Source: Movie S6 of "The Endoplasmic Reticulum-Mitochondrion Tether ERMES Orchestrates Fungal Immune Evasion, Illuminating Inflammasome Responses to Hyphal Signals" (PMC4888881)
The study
The authors infect cultured macrophages with the yeast Candida albicans and film inflammasome activation and macrophage death in parallel. They compare a control strain with a conditional mutant of MMM1, a subunit of the fungal ER-mitochondrion tether ERMES, with or without MCC950, a small-molecule inhibitor of NLRP3.

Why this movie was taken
It is the mmm1 mutant plus inhibitor condition. Immortalized reporter macrophages expressing ASC-Cerulean (cyan) were infected at 3 Candida per macrophage, with 10 µM MCC950 and with methionine and cysteine to keep MMM1 repressed. ASC is spread through the cytoplasm by default and gathers into a single bright speck when the inflammasome is activated. DRAQ7 (red) is a membrane-impermeant DNA dye that marks nuclei of dead macrophages. The paper describes no fluorescent label on the fungus. Single panel; z-stacks were acquired at 8.5 µm spacing (42.5 µm total). 24 frames; the printed clock runs from 1.00 to 24.00, apparently hours, about one frame per hour. No scale bar seen.

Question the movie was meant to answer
With NLRP3 inhibited, do macrophages infected with the mmm1 mutant form ASC specks or die, and if so when and how many?

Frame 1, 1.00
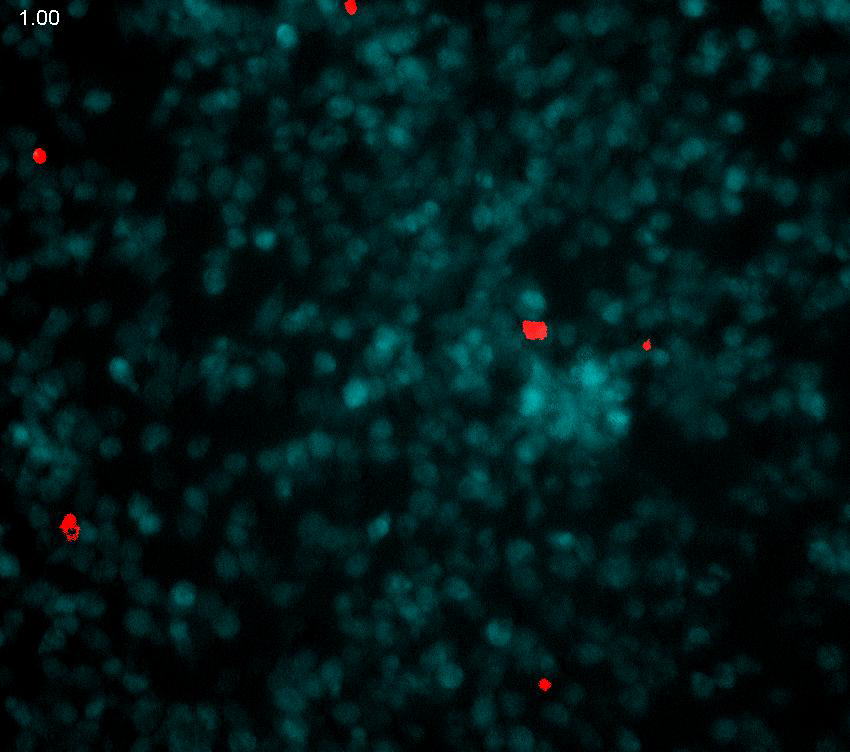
These macrophages are resting with their inflammasomes unassembled. Nearly all of the several hundred cells show ASC-Cerulean as a diffuse, rounded glow, and I see no convincing speck, although out-of-focus cells could hide a small one. ASC is the adaptor that links a sensor such as NLRP3 to caspase-1. In other work, an activated sensor nucleates ASC into filaments that collapse within minutes into one speck per cell; caspase-1 then matures IL-1β and cleaves gasdermin D, whose pores lead to lytic death. Candida can trigger this once engulfed, and its hyphae can also kill macrophages without the inflammasome, through membrane damage or by depleting glucose. MCC950 blocks NLRP3 itself, so specks appearing here would point to incomplete inhibition or another sensor, and death without specks to an NLRP3-independent route.

About six DRAQ7-positive objects are scattered through the field, so only a small percentage of cells have lost membrane integrity. They probably died during plating or early handling, since none sits beside a visible speck. Brightness varies between cells, likely through reporter expression and depth. One tight cluster is brighter, probably macrophages heaped together, perhaps around yeast, but the fungus is unlabelled and cannot be seen directly.

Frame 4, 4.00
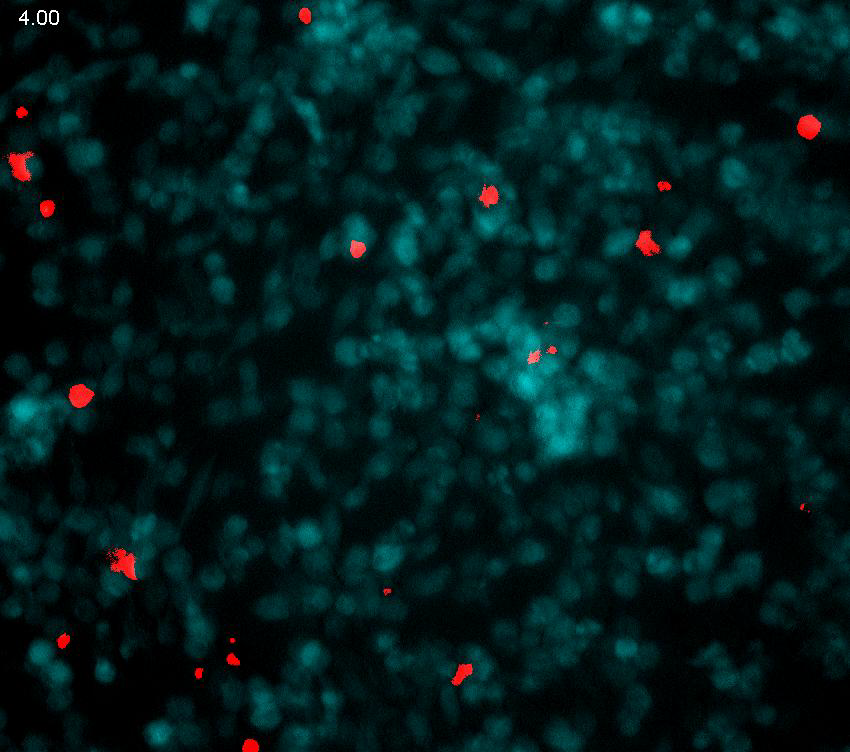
Macrophage death is rising slightly, with no sign of inflammasome assembly. DRAQ7-positive objects hold at around ten through clock 2.00 and 3.00, then reach nearly twenty at 4.00. Several are small enough to be nuclear fragments, and loose corpses can drift into view, so fewer cells may actually have died. ASC-Cerulean stays diffuse in the macrophages; the pale points over the bright central cluster are DRAQ7 fragments overlapping bright cytoplasm, not specks.

These deaths therefore fit handling losses or speck-independent injury better than NLRP3 activation, although hourly sampling could miss a speck lost as its cell lysed.

The dead nucleus beside the cluster turns ring-like, then breaks into pieces, probably as its chromatin disperses or neighbours engulf the corpse. Many living macrophages now look larger, and a few are spindle-shaped, suggesting that they are spreading and crawling, perhaps toward yeast, while most keep their membranes intact.

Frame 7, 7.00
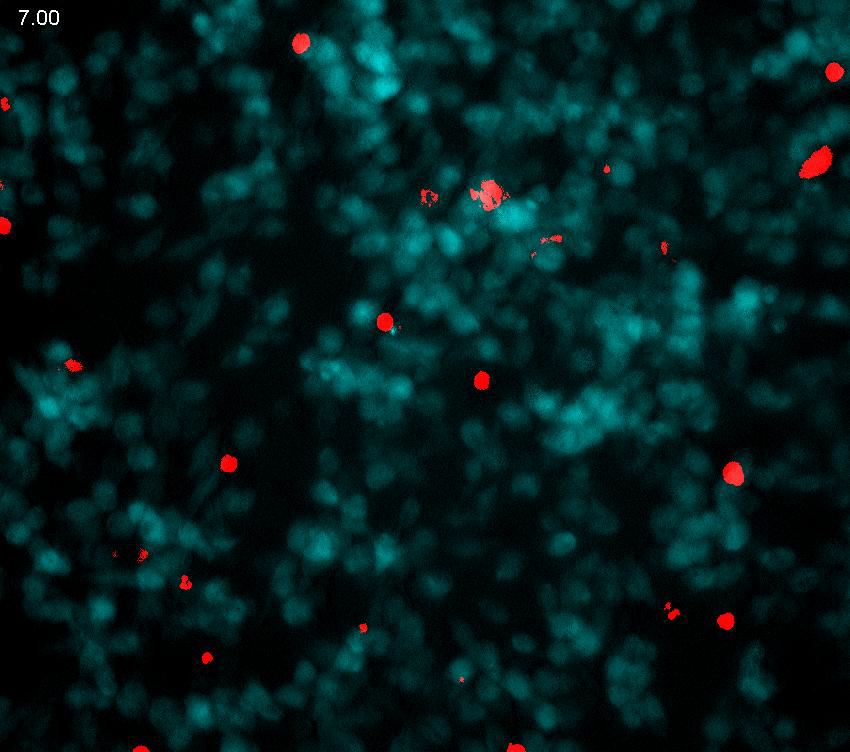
The macrophages are drawing together into clumps while most keep their membranes intact and ASC dispersed. Darker gaps open between the groups, especially on one side of the field. Neighbours are probably crawling toward yeast or dead cells, though detachment could contribute; the heaped cells look brighter probably because their ASC-Cerulean signals overlap.

Death is slow: DRAQ7 marks roughly 20 to 25 objects throughout, including fragments, and newly stained round nuclei appear as older ones break down, so this steady count hides some new deaths. One large dead nucleus collapses to a faint streak between clocks 4.00 and 5.00 beside living macrophages, which supports corpse dispersal or engulfment, although leaving the focal plane could also explain it.

At 7.00 the first compact ASC point appears, between a round nucleus that has probably been dead since 5.00 and a separate small DRAQ7 fleck. It could be a speck from either cell, and because DRAQ7 is already beside it, this frame cannot show whether assembly came before lysis. It is isolated: there is no wave of inflammasome assembly, as expected if MCC950 is holding NLRP3 inactive.

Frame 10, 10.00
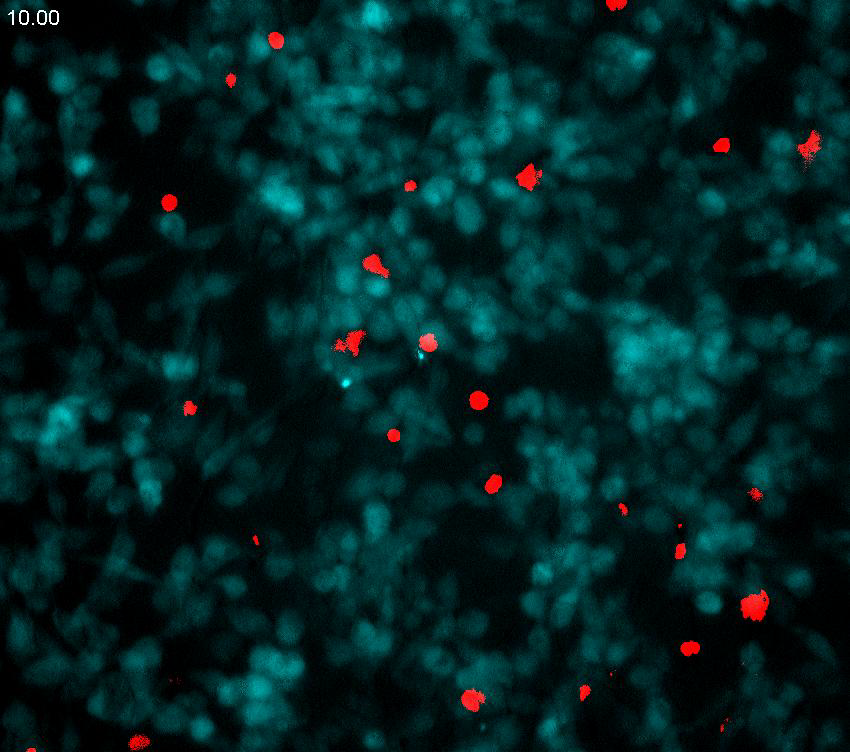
A very small number of macrophages now seem to assemble inflammasomes despite MCC950, while the population as a whole does not. Two bright, compact ASC-Cerulean points, each near a DRAQ7-positive nucleus, are present together at clocks 9.00 and 10.00. One can be followed from 8.00 and is probably the point seen at 7.00. The round nucleus moves away from it, while the small DRAQ7 fleck stays with it and becomes a rounder nucleus by 10.00, so the speck probably belongs to that second cell. The growing stain fits a membrane failing around an assembled speck, but DRAQ7 was there from the start, so the order is not captured and a focus shift could mimic the growth. The second speck appears at 9.00 near a nucleus already dead, which swells and then breaks up by 10.00, so its order is unclear too. Incomplete NLRP3 block or another sensor could explain both.

Elsewhere, DRAQ7 marks roughly 25 objects, little changed, and most lack a nearby speck. Hundreds of macrophages keep ASC diffuse and remain clumped, with more spindle-shaped crawlers between groups.

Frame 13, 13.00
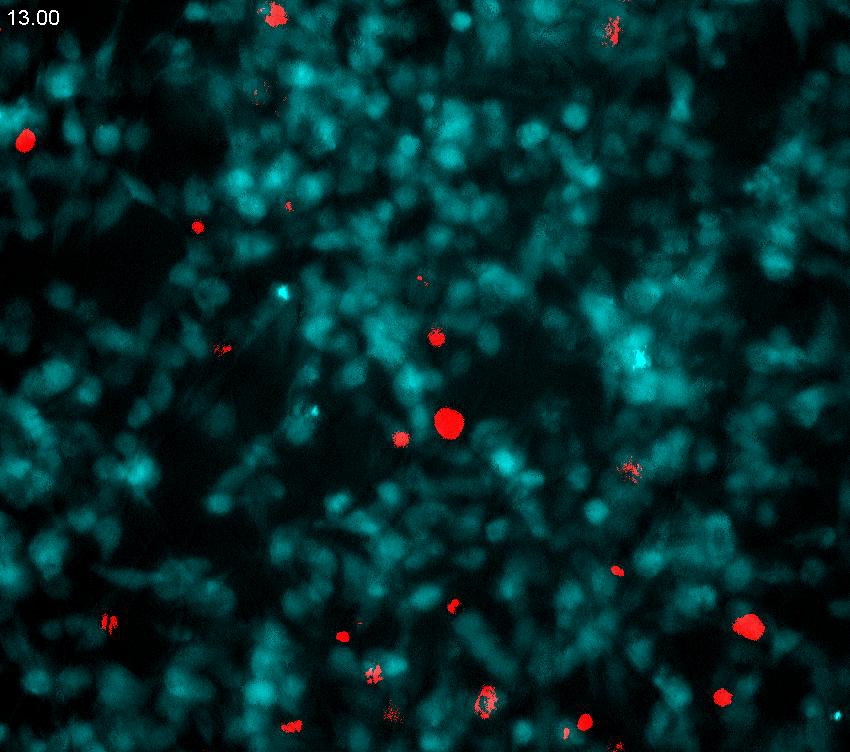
ASC specks remain rare, but one now outlasts the dead nucleus beside it. The nucleus has gone by clock 11.00, while the compact ASC point persists to 13.00, when it lies against a macrophage with diffuse ASC. In other work, specks released by lysed cells resist breakdown and are engulfed by neighbours; that may be happening here, though contact is not proof of uptake. The other speck overlaps its dead nucleus at 11.00 and is lost from view by 12.00.

At 13.00, three further compact ASC signals appear, one within the heaped macrophages, none touching DRAQ7. They may be new specks in cells with intact membranes, but the cluster's irregular patch could be overlapping cytoplasm, so they need to persist.

One speck-free dead nucleus swells to about one and a half times its width, consistent with chromatin loosening in a necrotic cell. DRAQ7 marks roughly 20 to 25 objects, so there is still no wave of death, and most macrophages keep ASC dispersed.

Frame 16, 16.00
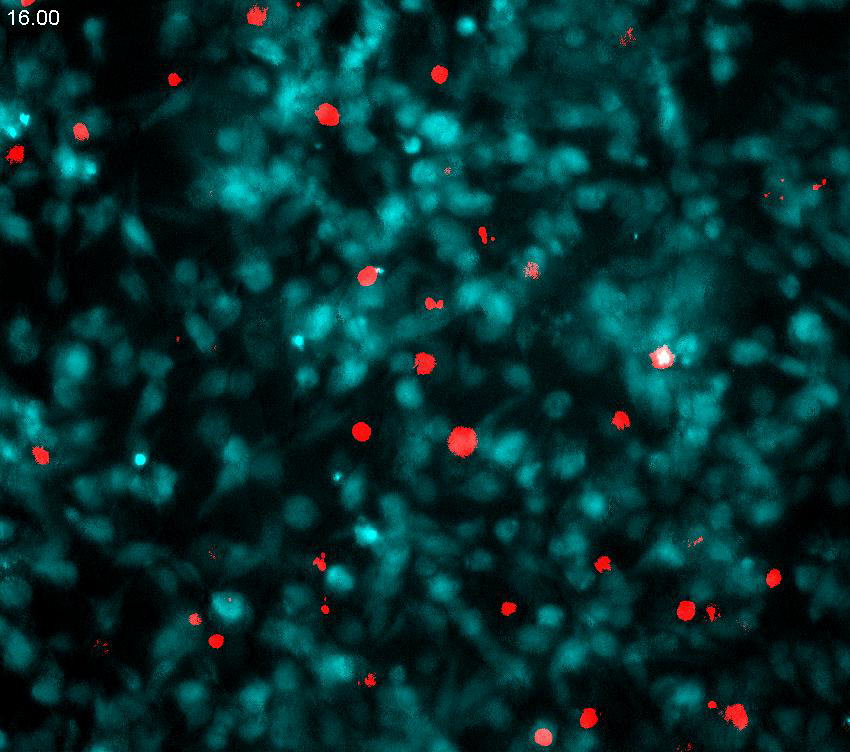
Inflammasome assembly is spreading to more macrophages, with compact ASC signals rising from a few at 13.00 to about ten at 16.00, still a small minority; MCC950 has not silenced every cell. One macrophage shows the assembly itself: its cytoplasm is diffusely bright at 14.00, then empties into a single hard point at 15.00, which stays DRAQ7-negative at 16.00.

Some assemblies lead into death. A small ASC point appears at 14.00 without DRAQ7, and a stained nucleus lies beside it from 15.00, the order expected of inflammasome activation followed by membrane failure, probably through gasdermin D pores. In the heaped cluster, the ASC patch first seen at 13.00 without DRAQ7 gains a faint stained rim at 14.00 and lies on a dead nucleus at 15.00 and 16.00. That also fits, although the patch is large for one speck and could be a condensed, dying cell. Another point, present since 13.00, is still unstained, so assembly does not always bring prompt lysis.

Death is accelerating modestly, from roughly 20 to 25 DRAQ7 objects to about 35, fragments included, with several newly stained round nuclei. Most lack a visible speck, suggesting a parallel route such as hyphal damage, while hundreds of macrophages keep ASC dispersed.

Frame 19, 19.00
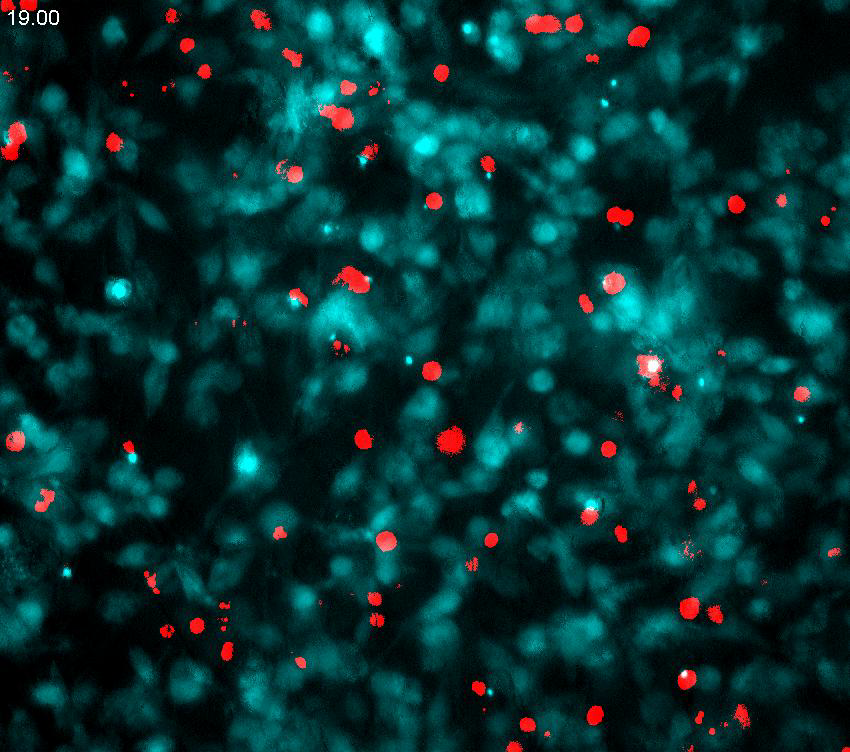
Inflammasome assembly and macrophage death are now rising together, so MCC950 is no longer keeping every inflammasome silent. Compact ASC signals climb from about ten to twenty or more, and DRAQ7 objects, fragments included, roughly double to around 65 or 70.

Two unstained specks from the last interval now lyse late. The one present since 13.00 gains a DRAQ7 fleck at 17.00, and the one that condensed at 15.00 stays unstained through 17.00, is flecked at 18.00 and sits beside a stained nucleus at 19.00, so each went about three or four hours before lysis. Another speck appears at 17.00 with only a faint fleck, then lies on a rounded dead nucleus from 18.00. This repeated order supports pyroptosis, although gasdermin D is not seen directly. Near the upper edge, a bright rounded macrophage draws its diffuse ASC into one point by 19.00, still without DRAQ7. In the heaped cluster, the dead nucleus frays while the ASC body persists.

Fading MCC950, stronger fungal stimulation or another sensor could explain the late rise; specks do not report which. In other work with Candida, residual late specks also formed under MCC950 during glucose starvation, and death went on [PMC7433900]. Most dead nuclei here still lack a visible speck, while hundreds of macrophages keep ASC diffuse.

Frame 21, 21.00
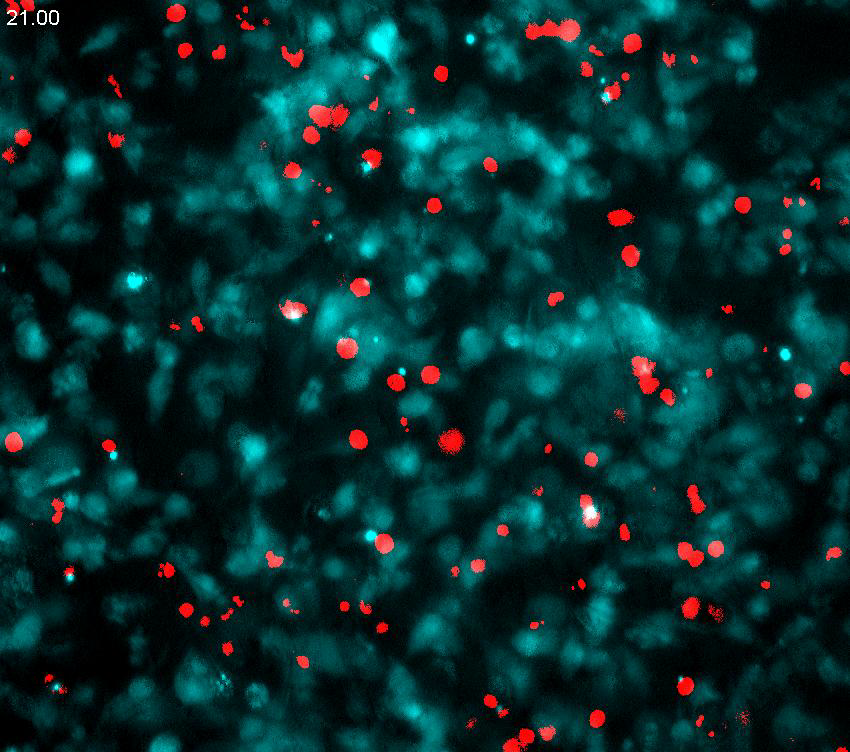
Inflammasome assembly is now repeatedly followed by membrane failure in individual macrophages, strengthening the case for pyroptosis despite MCC950. Between the two largest clumps, an ASC speck with no DRAQ7 touching it at 19.00 gains a fleck beneath it at 20.00 and sits beside a round dead nucleus at 21.00, separate from a neighbour that was already dead. At least two other unstained specks acquire DRAQ7 over the same interval, and one that appears at 20.00 is flecked by 21.00. Speck-to-lysis delay can therefore be as short as an hour or two, but it varies: the speck that condensed near the upper edge at 19.00 stays DRAQ7-negative throughout, and another newly formed at 20.00 is still unstained.

DRAQ7 objects, fragments included, climb from about 65 or 70 to about 95, so death continues to rise. Most dead nuclei still lack a nearby speck, leaving room for fungal damage or nutrient loss.

In the heaped cluster, the large ASC body fades over its dead nucleus, perhaps dispersing or leaving focus. The living population keeps its diffuse ASC, with no measurable widening of the gaps between cells, so lysis is still confined to scattered individuals.

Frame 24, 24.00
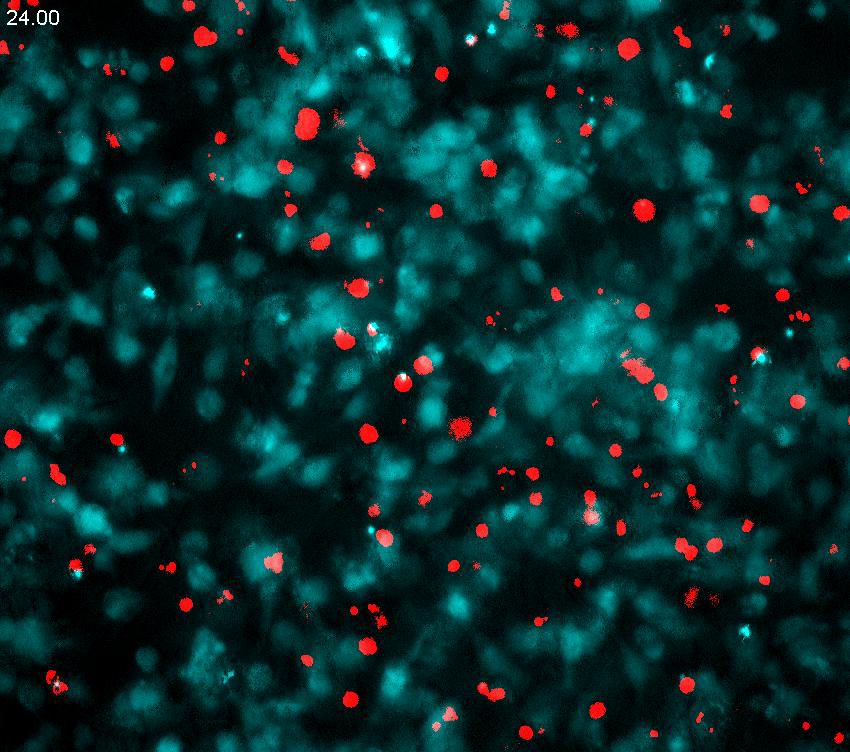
Inflammasome assembly keeps leading to membrane failure in individual macrophages, but the overall rise in both has slowed. DRAQ7 objects, fragments included, go from about 95 to roughly 105, barely beyond counting error, with the total stained area flat as new dead nuclei replace others that fragment or vanish; compact ASC signals also level off at roughly 25 to 30.

Near the upper edge, the ASC speck that condensed at 19.00 is still DRAQ7-negative at 22.00 and stained by 24.00, a delay of four to five hours, and another on the far side of the large clump lies beside a dead nucleus by then. Between the clumps, ragged, granular ASC appears at 22.00, a compact body joins it at 23.00, and DRAQ7 overlaps that body at 24.00, again assembly before lysis. The granules could be several aggregates or a fragmenting cell. One ragged ASC body stays unstained.

Some ASC bodies fade over dead nuclei, probably by dispersal, uptake or focus. By the end, about 200 resolvable macrophages keep diffuse ASC, so activation is late and confined to a minority. In the companion movie of the same mutant without active inhibitor, compact signals peak above a hundred, so MCC950 probably prevents most assembly here.

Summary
Macrophages keep ASC dispersed until a sensor such as NLRP3 nucleates it into a speck. In other work, caspase-1 then opens gasdermin D pores, which would admit DRAQ7. At clock 1.00, hundreds of cells show diffuse ASC-Cerulean, and about six DRAQ7 objects mark early dead cells. From 4.00 to 14.00, DRAQ7 objects stay near 20 to 25, fragments included, while macrophages spread, crawl and clump. The first compact ASC point appears at 7.00, two clear specks lie near dead nuclei at 9.00 to 10.00, and three more compact signals appear at 13.00. From 14.00 specks become more frequent, reaching about ten at 16.00 and twenty or more at 19.00, while DRAQ7 objects rise from about 35 to 65 or 70. Several macrophages form a speck first and take up DRAQ7 later, supporting pyroptosis. Death reaches about 95 objects at 21.00 and 105 at 24.00, as specks level off at roughly 25 to 30. Most dead nuclei have no nearby speck, and about 200 resolvable macrophages still keep ASC diffuse.

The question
Yes: despite MCC950, some macrophages form specks and many die, but late. Specks are rare from 7.00 to 13.00 and increase from 14.00, to roughly twenty to thirty after 19.00, a small minority of cells. DRAQ7 objects rise from six to about 105, although fragments inflate that total and corpse loss hides some deaths. Frames 14.00 to 19.00 and 19.00 to 24.00 best show specks preceding lysis. Counted the same way, the companion movie of this mutant without active inhibitor has about 105 compact signals at 16.00 and 113 at 19.00, against 13 and 24 here, and its DRAQ7 count reaches 76 at 16.00, a level passed here only between 19.00 and 20.00, but ends close by (about 120 against 105). MCC950 therefore cuts visible specks several-fold and delays death by hours without preventing it. With the control strain, the companion MCC950 movie has at most two compact signals yet more than 300 DRAQ7 objects, so Candida can kill macrophages with almost no visible specks. Other work also found residual late specks, and little rescue of late death, under MCC950 [PMC7433900]. Each comparison is one field, hourly sampling and focus can miss specks, and the movie does not show which sensor acted.

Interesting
1. Speck-to-lysis delay varies. Some macrophages take up DRAQ7 within one or two hours, but specks from 13.00 and 15.00 stay unstained until 17.00 and 18.00, and one that condensed at 19.00 is unstained at 22.00 and stained by 24.00. Gasdermin D activity or membrane repair may differ between cells. Confidence is moderate; film every few minutes with a caspase-1 reporter, with and without gasdermin D.

2. One ASC speck outlasts the dead nucleus near it (11.00 to 13.00), comes to lie against a macrophage with diffuse ASC, and is reduced to faint granules over that cell by 14.00. Neighbours may engulf released specks, which in other work can seed further inflammasomes in the recipient [PMC9174887]. Confidence is low, since contact is not uptake and focus could fade the point; mix ASC-Cerulean cells with differently labelled macrophages and block phagocytosis.

3. Macrophages gather into clumps by 7.00, before most specks appear, and some become spindle-shaped. They may be crawling toward yeast or corpses, which could concentrate fungal contact. Clumping is clear but its cause is a guess; film labelled Candida alongside uninfected macrophages, and inhibit actin-driven migration.

